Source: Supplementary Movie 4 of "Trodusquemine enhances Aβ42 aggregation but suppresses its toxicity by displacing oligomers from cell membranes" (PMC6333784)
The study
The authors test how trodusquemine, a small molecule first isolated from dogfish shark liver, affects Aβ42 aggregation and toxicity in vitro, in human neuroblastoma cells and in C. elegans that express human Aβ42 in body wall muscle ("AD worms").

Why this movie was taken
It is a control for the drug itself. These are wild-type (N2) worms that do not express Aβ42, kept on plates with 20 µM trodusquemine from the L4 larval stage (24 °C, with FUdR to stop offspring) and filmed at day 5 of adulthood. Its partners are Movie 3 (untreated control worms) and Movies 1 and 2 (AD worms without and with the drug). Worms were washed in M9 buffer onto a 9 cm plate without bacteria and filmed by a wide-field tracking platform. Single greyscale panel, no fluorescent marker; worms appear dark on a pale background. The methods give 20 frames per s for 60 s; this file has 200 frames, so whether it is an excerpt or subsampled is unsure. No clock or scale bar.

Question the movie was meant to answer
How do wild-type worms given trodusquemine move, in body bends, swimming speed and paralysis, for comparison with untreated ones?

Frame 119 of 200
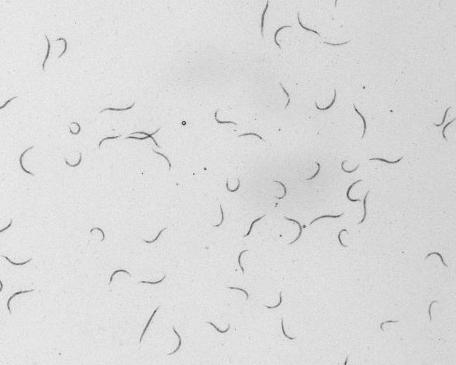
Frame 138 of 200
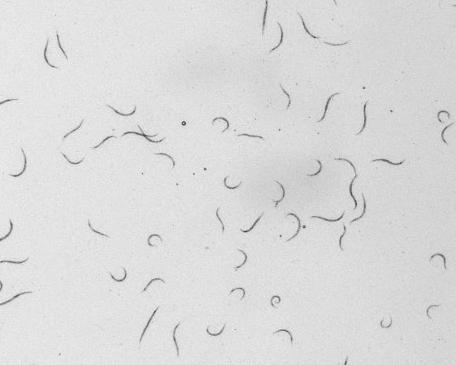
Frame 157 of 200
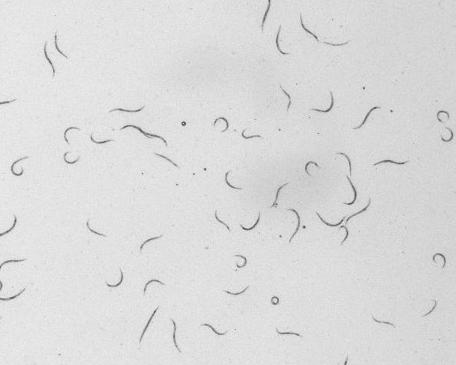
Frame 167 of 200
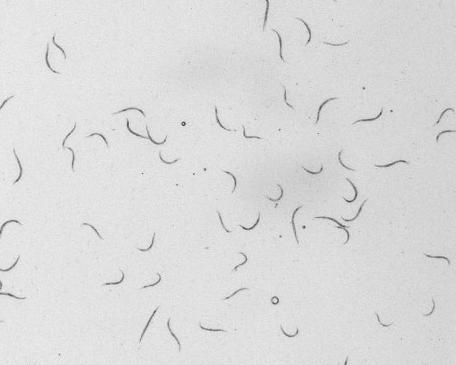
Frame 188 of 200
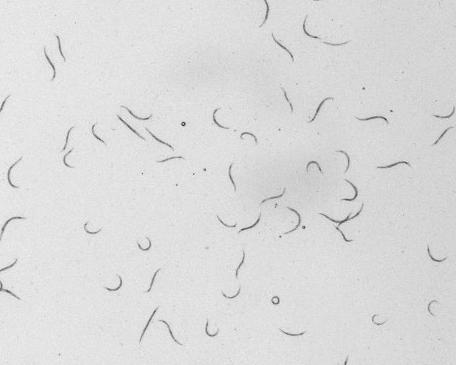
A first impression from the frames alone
Several distant worms hold coils together and let go within about ten frames. Frames show tight curls or near-rings in these six worms in at least part of frames 138-160, most clearly at 154-157. All are opening or open by about 165-167: the centre-right one by 160, the left-edge, upper-centre, right-edge and far-right ones by 165, and the one below centre opening at 165. Earlier notes saw three and called it chance, but the full sheet suggests more. One ring in the lower part of the plate stays shut, so release is not universal. Established knowledge: worms respond to vibration and light. Inference: an unseen shared stimulus, such as a small plate tap, could have ended the one-sided holds together. Selective attention and the normal turnover of short deep bends are strong alternatives.

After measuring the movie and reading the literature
Worms uncoiling together: not distinguishable from chance
Seven swimming worms open from tight curls within eight frames of each other, the busiest such moment in the movie, but tracking 45 worms shows that chance overlap of ordinary pauses and swimming strokes produces similar clusters, and no plate jolt or light flash is seen.

What could not be tested comes first: no deliberate tap was given, so the cause is untested, and the clustering tests can miss a small group of worms.

Swimming C. elegans beat from side to side and sometimes pause bent or ring-shaped. The first reader saw distant worms leave such curls at nearly the same time and suggested a shared stimulus.

The curls are real. I tracked 45 single worms and measured extent over length. All 7 named worms were tightly bent and opened, with last curled frames between 157 and 164. But only 2 had long holds (24 and 31 frames) and 1 an intermediate one (11). The other 4 were curled for 3-8 frames, like 48 of the movie's 68 bends of three frames or more. Holding together is true of 2-3 worms.

The timing is not distinguishable from chance. When traces are shifted independently, the busiest ten frames hold 4.2 long-hold releases on average; the movie has 4 (p=0.84). That test finds 6 planted releases in 18 of 20 runs, but 5 in only 11 and 4 in 1.

Three measurements lean the reader's way. Counting every bend of three frames or more, frames 158-165 contain 9 releases, the most in any eight-frame window, against 7.0 expected (p=0.074). No tracked worm is tightly curled in frames 165-173 (p=0.015-0.028 alone; 0.23 family-wise over 25 statistics). Frame-to-frame change peaks at 162-163, three SD above its mean, and it comes from worms, not background. Measured per worm, that peak has p=0.22-0.28 for all 45 and 0.81-0.96 for the 38 outside the seven. These are overlapping views of one moment, and the eight-frame test finds 8 planted releases in only 21 of 30 runs. A weak effect is therefore not excluded.

No stimulus is visible: specks do not jump and brightness does not step. None of the 3 partner movies shows clustered release (p=0.18-0.86), though all 3 contain brief holds.

The source paper gives group averages of bends, speed and paralysis. Brief bent "posing" during swimming is published (PMC7478975), as is curling that rises with age (PMC4102393). Only a simultaneous release would be new, and it is not established. I put chance overlap at about 80% and a weak shared stimulus at about 10%. That the holds are posing is inferred. Filming with a deliberate tap would decide it.

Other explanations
1. Weak shared stimulus, about 10%. For: 9 releases in 8 frames (p=0.074), whole-frame motion peak, coil-free gap. Against: no image jolt, no brightness step, 38 other tracks unremarkable, the permanent ring stays shut, and release is spread over 157-164. A vibration that does not displace the image would not be seen. Needs a deliberate tap; cannot be run here.
2. Contact between the two right-edge worms coupling that pair only, about 8%. For: they touch or overlap at frames 138-146; last curled frame 159 in both. Against: separated from about 148; 1 pair only.
3. Video artefact (splice, duplicate, drift), about 2%. Against: no duplicates, background pixel change flat at 2.45 with SD 0.01, drift slow and sub-pixel.
4. Trodusquemine effect: untested. Holds also occur in untreated wild-type worms; one movie per condition.

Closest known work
Nearest: PMC7478975 (opened at passages): swimming C. elegans interrupt beating with short motionless bent "posing" on a 1-s scale. Same: brief spontaneous bent holds. Differs: single-animal kinetics; the passages read do not treat timing between animals.
PMC4102393, CeleST (opened at passages): swimmers can stop and curl into an O or 6; curling rises with age. Differs: no cross-worm timing in the passages read.
PMC5030097 (opened at passages): evoked and spontaneous coils of crawling worms on agar.
PMC2834598 (opened, but the passages returned were only references; abstract): episodic swimming and quiescence.
The one search for tap-driven synchrony in swimming worms gave no match. Left as new: only simultaneous release across worms, which is not established here.

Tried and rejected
A check segmentation gave no output; redone in checks. First null used 29 full-length tracks and missed the right-edge pair; repeated with 45. My first draft called frame differences steady; wrong, they peak at 162-163, so I tested motion per worm: p=0.22-0.28 for all 45, 0.81-0.96 for the other 38. Population rate of shape change: p=0.93. Straightening of the 38 others: highest 10-frame mean starts at frame 163, p=0.44. Coil-free gap: fails family-wise correction. Limits: R mixes holds with stroke peaks; motion boxes can include neighbours; frame rate unsure; one movie per condition.

